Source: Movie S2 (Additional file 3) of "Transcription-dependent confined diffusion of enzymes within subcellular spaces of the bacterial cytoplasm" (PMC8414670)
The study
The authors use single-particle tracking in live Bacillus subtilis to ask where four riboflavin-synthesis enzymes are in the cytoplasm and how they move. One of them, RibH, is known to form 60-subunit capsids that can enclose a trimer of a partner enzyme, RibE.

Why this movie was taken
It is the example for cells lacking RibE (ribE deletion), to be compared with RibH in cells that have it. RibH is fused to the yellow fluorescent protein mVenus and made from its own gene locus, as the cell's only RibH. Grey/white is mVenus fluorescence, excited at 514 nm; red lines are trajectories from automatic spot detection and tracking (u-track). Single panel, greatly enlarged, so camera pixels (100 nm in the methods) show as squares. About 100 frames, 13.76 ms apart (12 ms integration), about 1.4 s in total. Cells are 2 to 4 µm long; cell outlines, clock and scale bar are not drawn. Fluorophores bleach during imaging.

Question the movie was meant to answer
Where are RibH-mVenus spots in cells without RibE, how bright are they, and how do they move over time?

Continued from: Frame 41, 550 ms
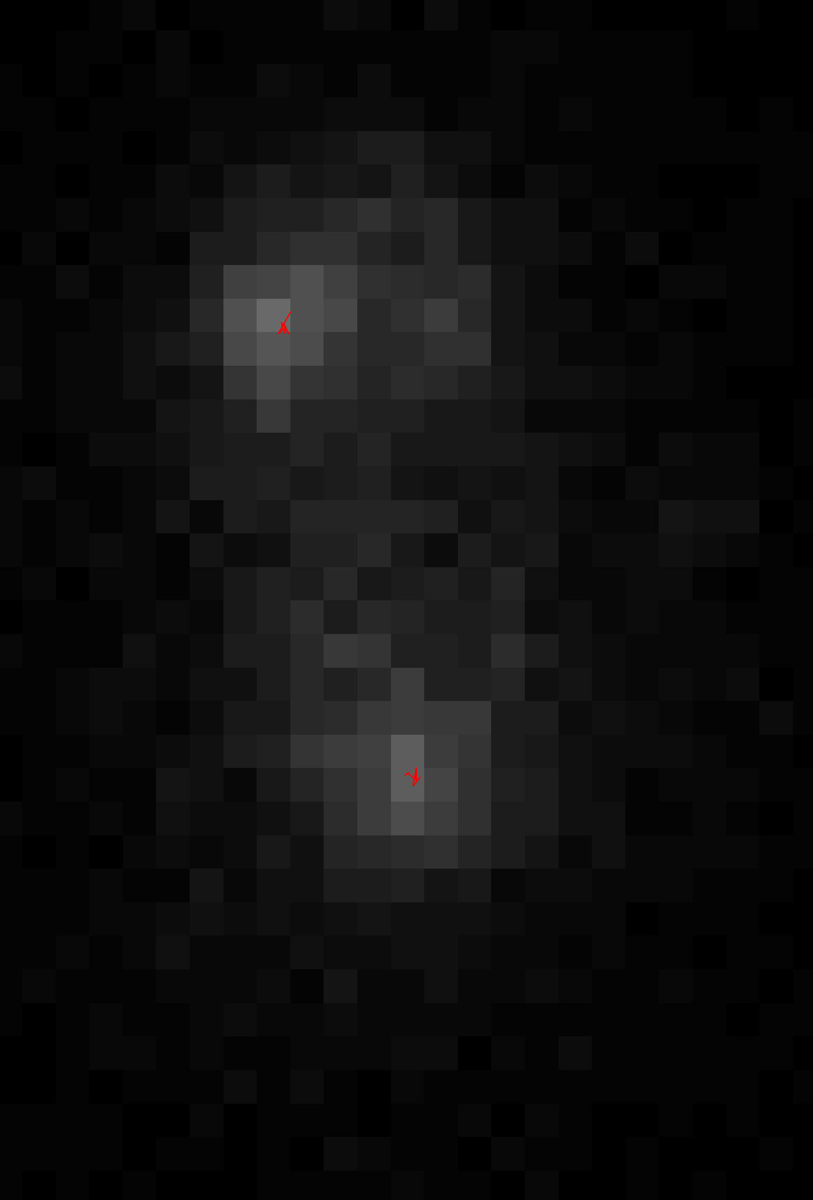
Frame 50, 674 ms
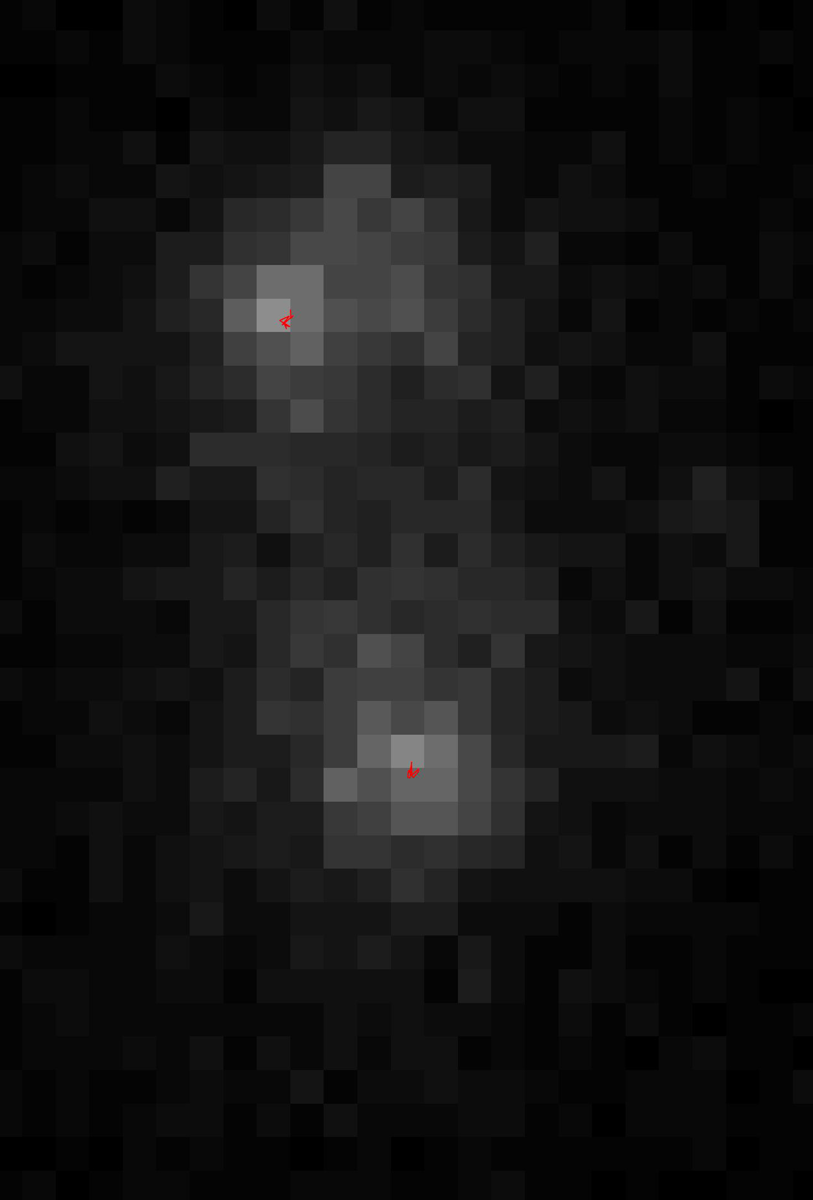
The two tracked RibH spots stay locked in place in the RibE-free cell. At 674 ms they are still about 1.4 µm apart and within about a pixel (100 nm) of their starts, whereas free diffusion at 0.1 µm²/s would typically have carried each about 520 nm. Their steps keep falling back over the same small area, so confinement, by attachment or by trapping in a pocket, remains the best reading.

Both spots and the haze rise and fall together: brighter at 605 ms, dim at 660 ms, brighter again at 674 ms. Separate particles are unlikely to gain and lose RibH in step, and the faint glow around the cell follows the same swings, so varying excitation is more likely. The spot that began brightest again matches or exceeds its neighbour at 592-605 ms but not for most of the interval, so its loss of the lead is only partly flicker.

The weaker paired spot remains untracked and has faded steadily since the start, relative to the haze as well. Over the interval as a whole its site is still clearly brighter than the haze toward the cell end, so the particle is probably still there with fewer emitting mVenus copies.

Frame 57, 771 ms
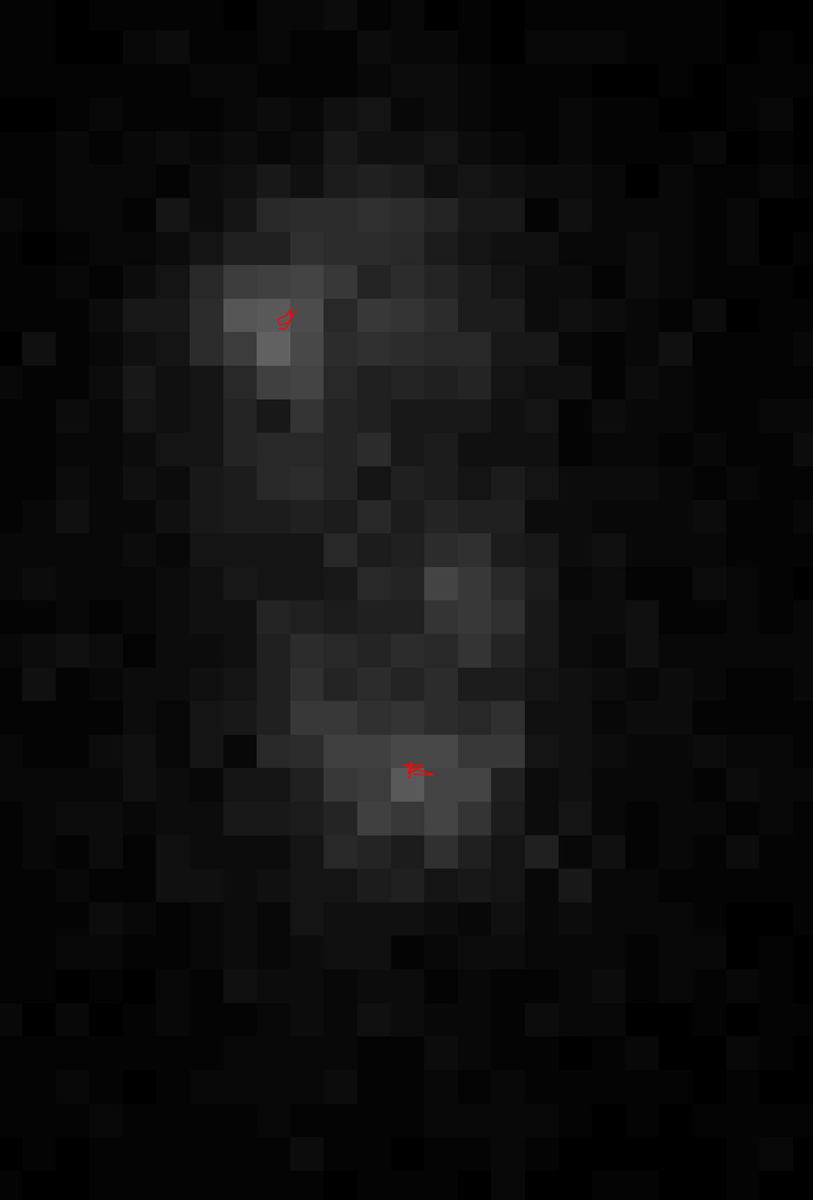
The two tracked RibH spots remain confined without RibE: at 771 ms they are still about 1.4 µm apart and within about a pixel (100 nm) of their starts, whereas free diffusion at 0.1 µm²/s would typically have carried each about 555 nm. The spot that began brightest makes a sideways excursion of under a pixel around 757 ms and falls back. With its signal this low, that is probably localisation error rather than escape.

Both spots and most of the haze are dimmer at 771 ms than at 743 ms. The glow around the cell drops too, which again points to excitation rather than simultaneous RibH loss.

The weaker paired spot stays untracked, though signal at its site at 743-757 ms suggests it is still there. Near mid-cell, a dim patch a few pixels wide stands out at both 757 and 771 ms, where a patch was also seen at 14-138 ms and briefly at 358 ms. A signal returning to the same place suits a faint RibH particle held there better than a fast oligomer passing through.

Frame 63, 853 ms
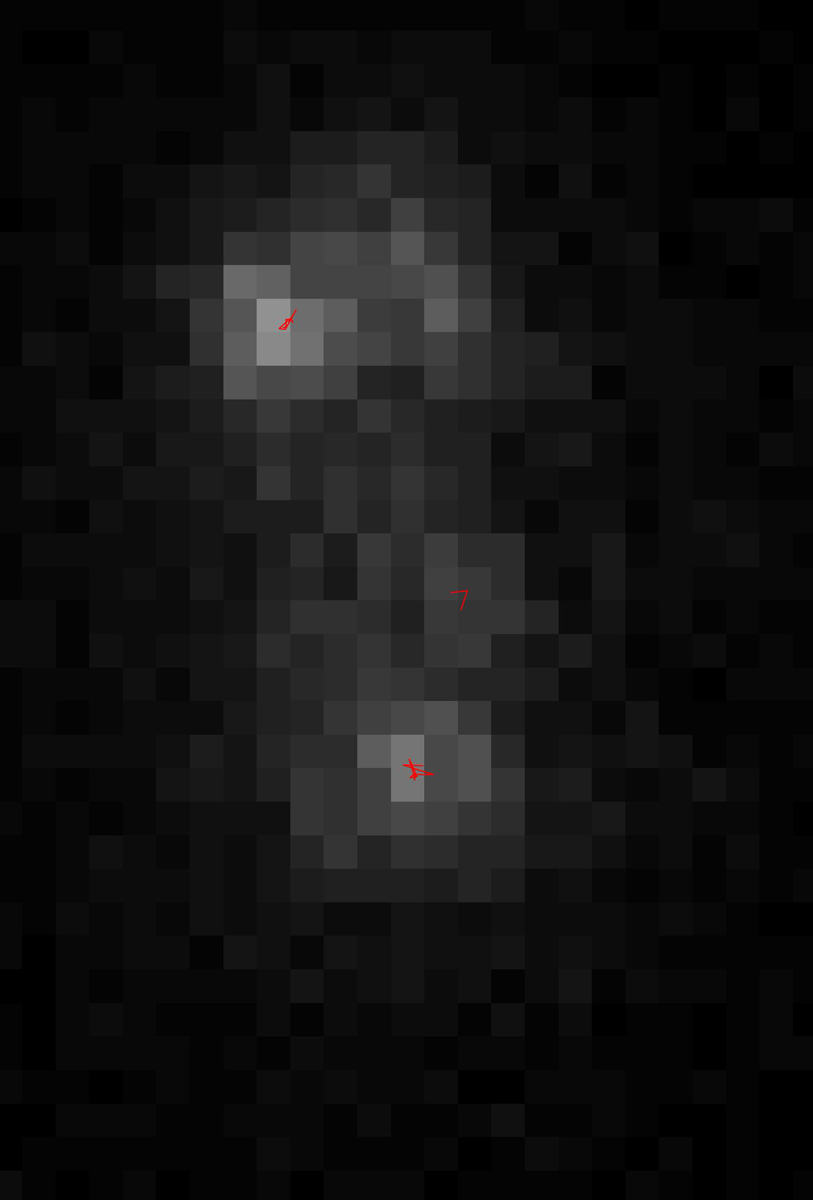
A third RibH signal is now being followed near mid-cell, about 0.5 µm from the spot that began brightest. Its trajectory appears at 839 ms, and its two steps by 853 ms are each about half a pixel (roughly 50 nm). It lies where the dim patch stood out at 757-771 ms, so a faint, slow RibH particle hovering near the detection limit is likely. The signal is barely above the haze, so a chance linking of noise remains possible.

The two long-tracked spots remain about 1.4 µm apart and confined. The one that began brightest sinks to about half its usual height above the haze at 798-839 ms while its counterpart hardly changes, then recovers much of it at 853 ms. Bleaching cannot reverse like that, so a small focal shift, blinking or movement of RibH within that spot is more likely. Both spots, the haze and the surrounding glow also brighten together at 853 ms, which points to excitation.

The weaker paired spot's site also brightens at 853 ms, still untracked, so it probably persists there.

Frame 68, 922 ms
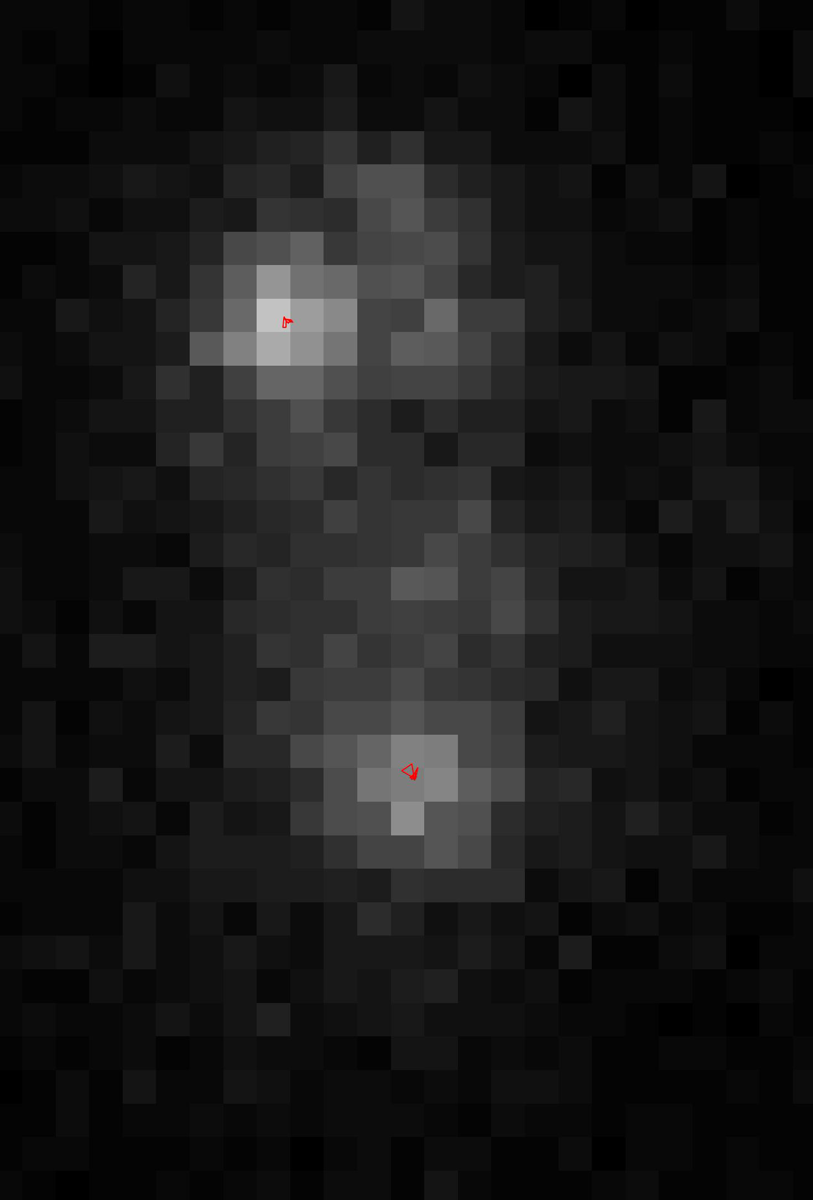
The RibH spots near the two ends stay confined in the RibE-free cell: they remain about 1.4 µm apart at 922 ms, when free diffusion at 0.1 µm²/s would typically have carried each about 600 nm. Their recent trails have tightened to roughly 30-50 nm, so much of the earlier jitter was probably localisation error and their true motion is smaller still.

The faint mid-cell RibH signal is followed through 894 ms within about a pixel, then loses its track at 908 ms. Its excess over the haze is much the same at 908-922 ms, so the tracker probably lost it near the detection limit rather than the RibH leaving.

Both spots and the haze dim at 881 ms and brighten strongly by 922 ms together with the surrounding glow, so excitation is varying and bleaching has not removed most of the mVenus signal. The spot that began brightest still lags its counterpart, consistent with partial bleaching or defocus. The weaker paired spot's site brightens too, about 0.45 µm from its neighbour, supporting its persistence there.

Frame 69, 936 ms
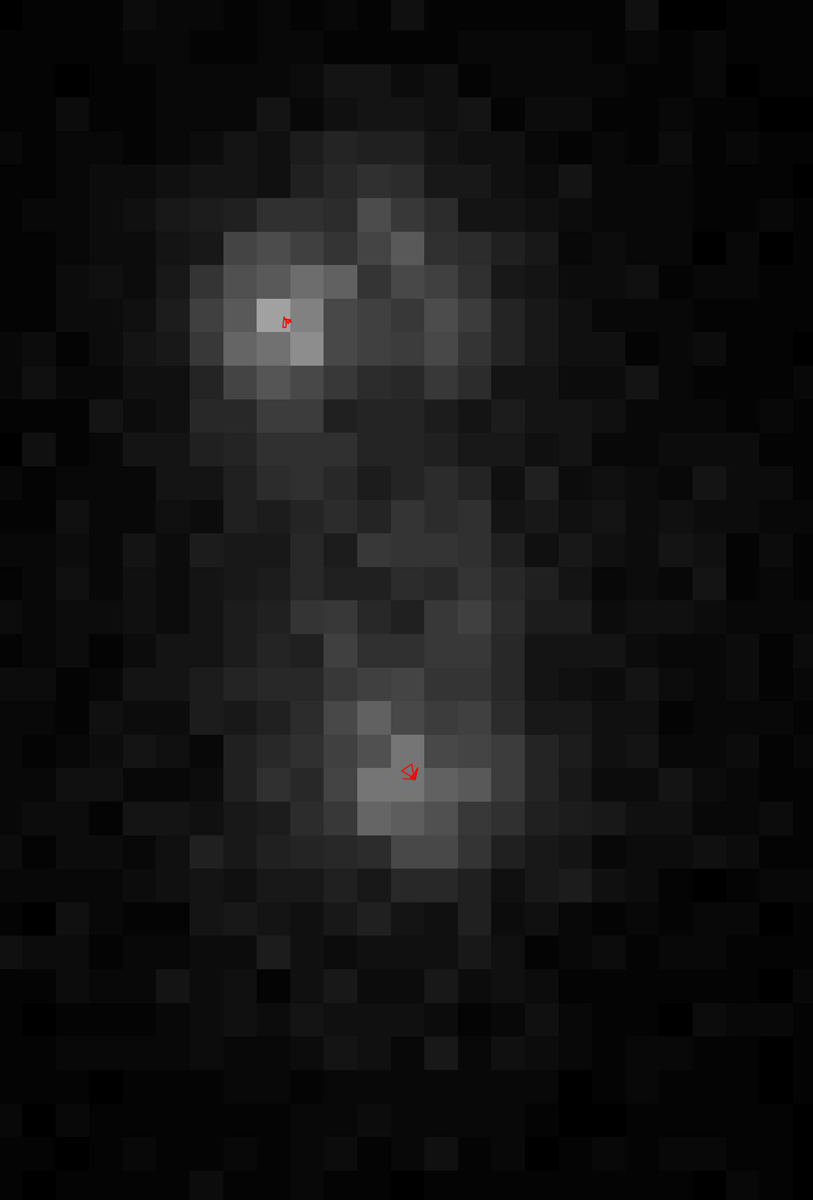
The two tracked RibH spots do not measurably move in this 14 ms step. Their latest steps fall within the same 30-50 nm trails, still about 1.4 µm apart, so both stay confined without RibE. One step adds little by itself: even free diffusion at 0.1 µm²/s would typically cover only about 75 nm. The case for confinement still rests on the whole 936 ms.

Both spots and the haze are dimmer than at 922 ms, reversing the brightening seen then, and the glow around the cell falls as well. A drop shared by the whole field points to excitation rather than RibH leaving either assembly. The one that began brightest remains the weaker of the two.

The weaker paired spot's site and the mid-cell site dim with everything else and show no sharp spot, but both still stand slightly above the haze around them. The loss of their outlines therefore follows the weaker signal and gives no sign that RibH has left either place.

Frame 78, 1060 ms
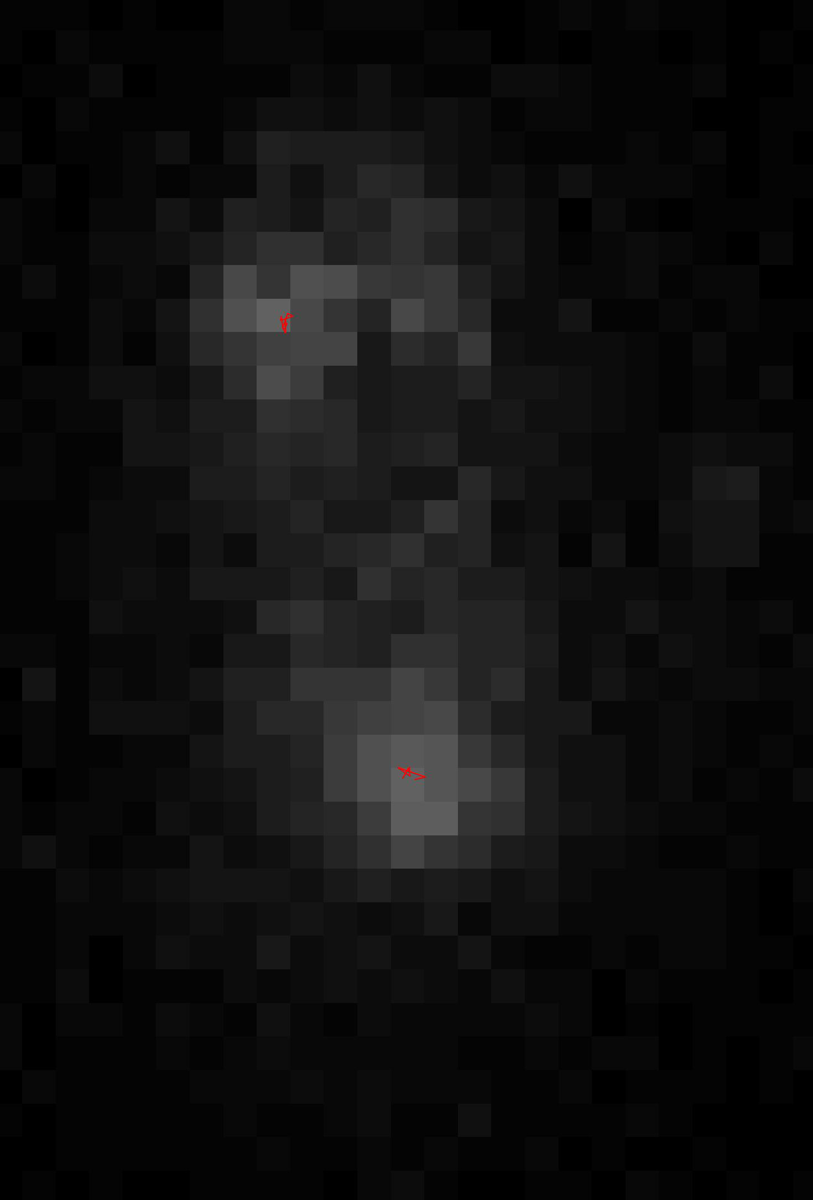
The two tracked RibH spots are still held in place without RibE after a full second. At 1060 ms they remain about 1.4 µm apart, each within a pixel (100 nm) of its start, whereas free diffusion at 0.1 µm²/s would typically have carried each about 650 nm. The trail of the spot that began brightest widens to about 80 nm by 1060 ms, probably because fewer photons make it harder to localise.

Its counterpart leads through 1046 ms, and the order reverses only at 1060 ms, when the counterpart drops. One frame is too little to undo the longer trend, in which the spot that began brightest has lost its early lead. Both the counterpart and the haze are dim at 1060 ms along with the surrounding glow, but they were bright at 991 ms and the haze has shown no steady decline since about 250 ms. Shared flicker in excitation fits this better than mVenus bleaching or RibH loss.

Signal at the weaker paired spot's site is clearest at 977-991 ms, still untracked, and shows again at 1060 ms, so it probably persists there. The mid-cell patch remains detectable to about 991 ms and then fades into the haze.

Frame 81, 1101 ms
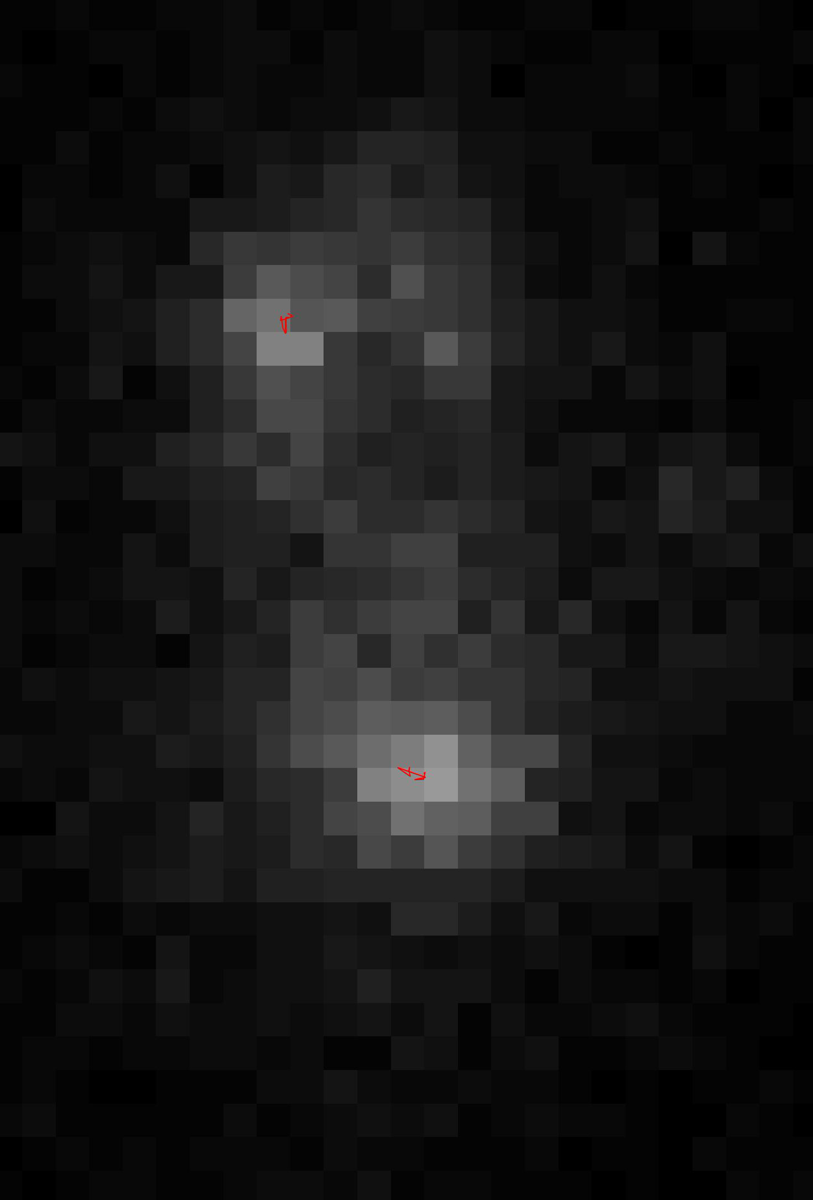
The two tracked RibH spots stay confined in the RibE-free cell. At 1101 ms they are still about 1.4 µm apart and within a pixel (100 nm) of their starts, when free diffusion at 0.1 µm²/s would typically have carried each about 660 nm. The trail of the spot that began brightest still spans about 80 nm, but its new steps stay within that span, so it has not begun to escape.

Both spots and the haze brighten from 1060 to 1101 ms, together with the surrounding glow, so the dimness at 1060 ms was mostly reversible flicker. Excitation is the likelier cause, because separate particles would not gain RibH together. The spot that began brightest is somewhat weaker than its counterpart at 1073-1087 ms and leads at 1101 ms, so it still holds many emitting mVenus copies, though one leading frame could be noise.

At the weaker paired spot's site, signal remains above the haze through these frames, with one bright pixel on the site and another toward the cell end at 1101 ms. It is untracked and faint, but its fixed position favours the same RibH particle over haze.

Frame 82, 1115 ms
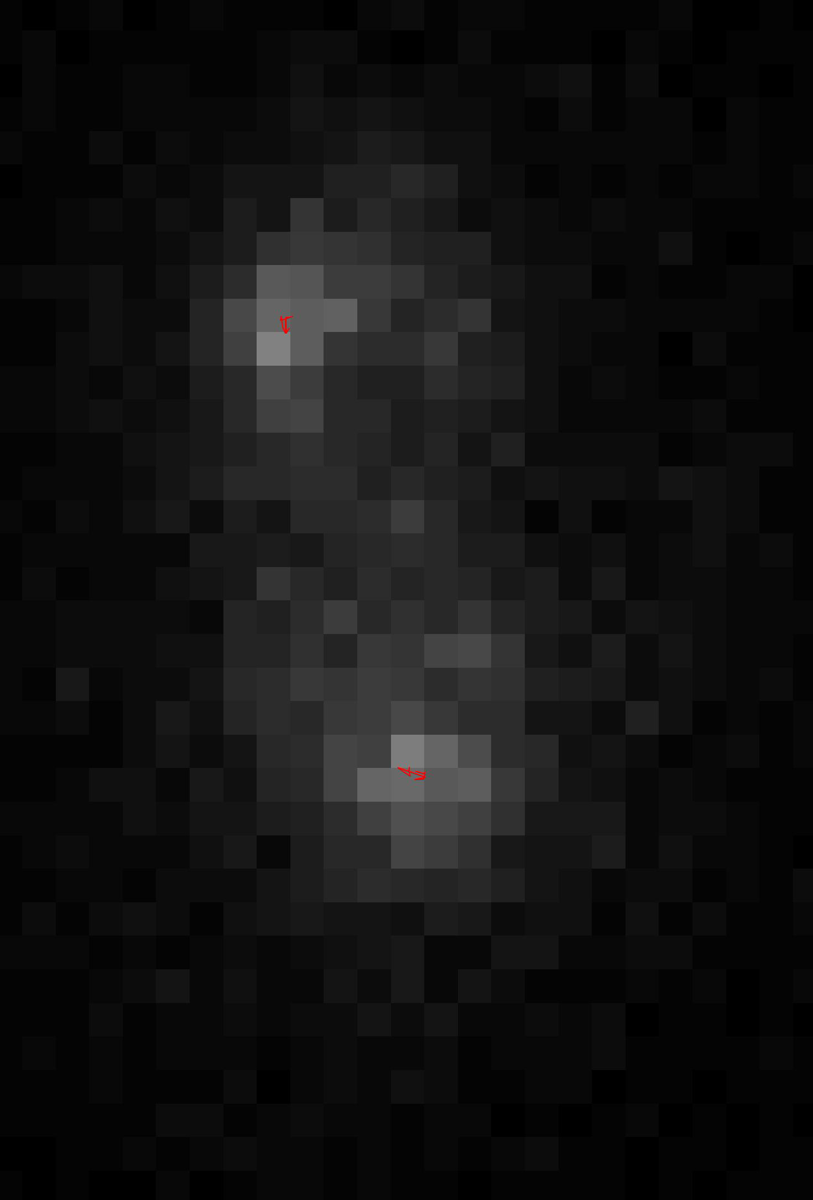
The two tracked RibH spots do not measurably move in this 14 ms step. Their newest positions fall within the existing trails, about 1.4 µm apart, so both remain confined without RibE. A single step is weak evidence, since even free diffusion at 0.1 µm²/s would typically cover only about 75 nm.

The spot that began brightest loses the lead it had at 1101 ms and is again no brighter than its counterpart, whose brightness hardly changes while the surrounding haze dims. That lead was therefore within the flicker and says little about how many emitting mVenus copies each assembly holds. Photon noise, blinking or a slight focal shift could produce such an uneven drop in one frame, so neither RibH loss nor selective bleaching follows from it.

The weaker paired spot's site shows only faint pixels, now barely distinct from the haze, which fits a particle near the detection limit in a dimmer frame. The scattered brighter pixels toward mid-cell form no trackable RibH spot.

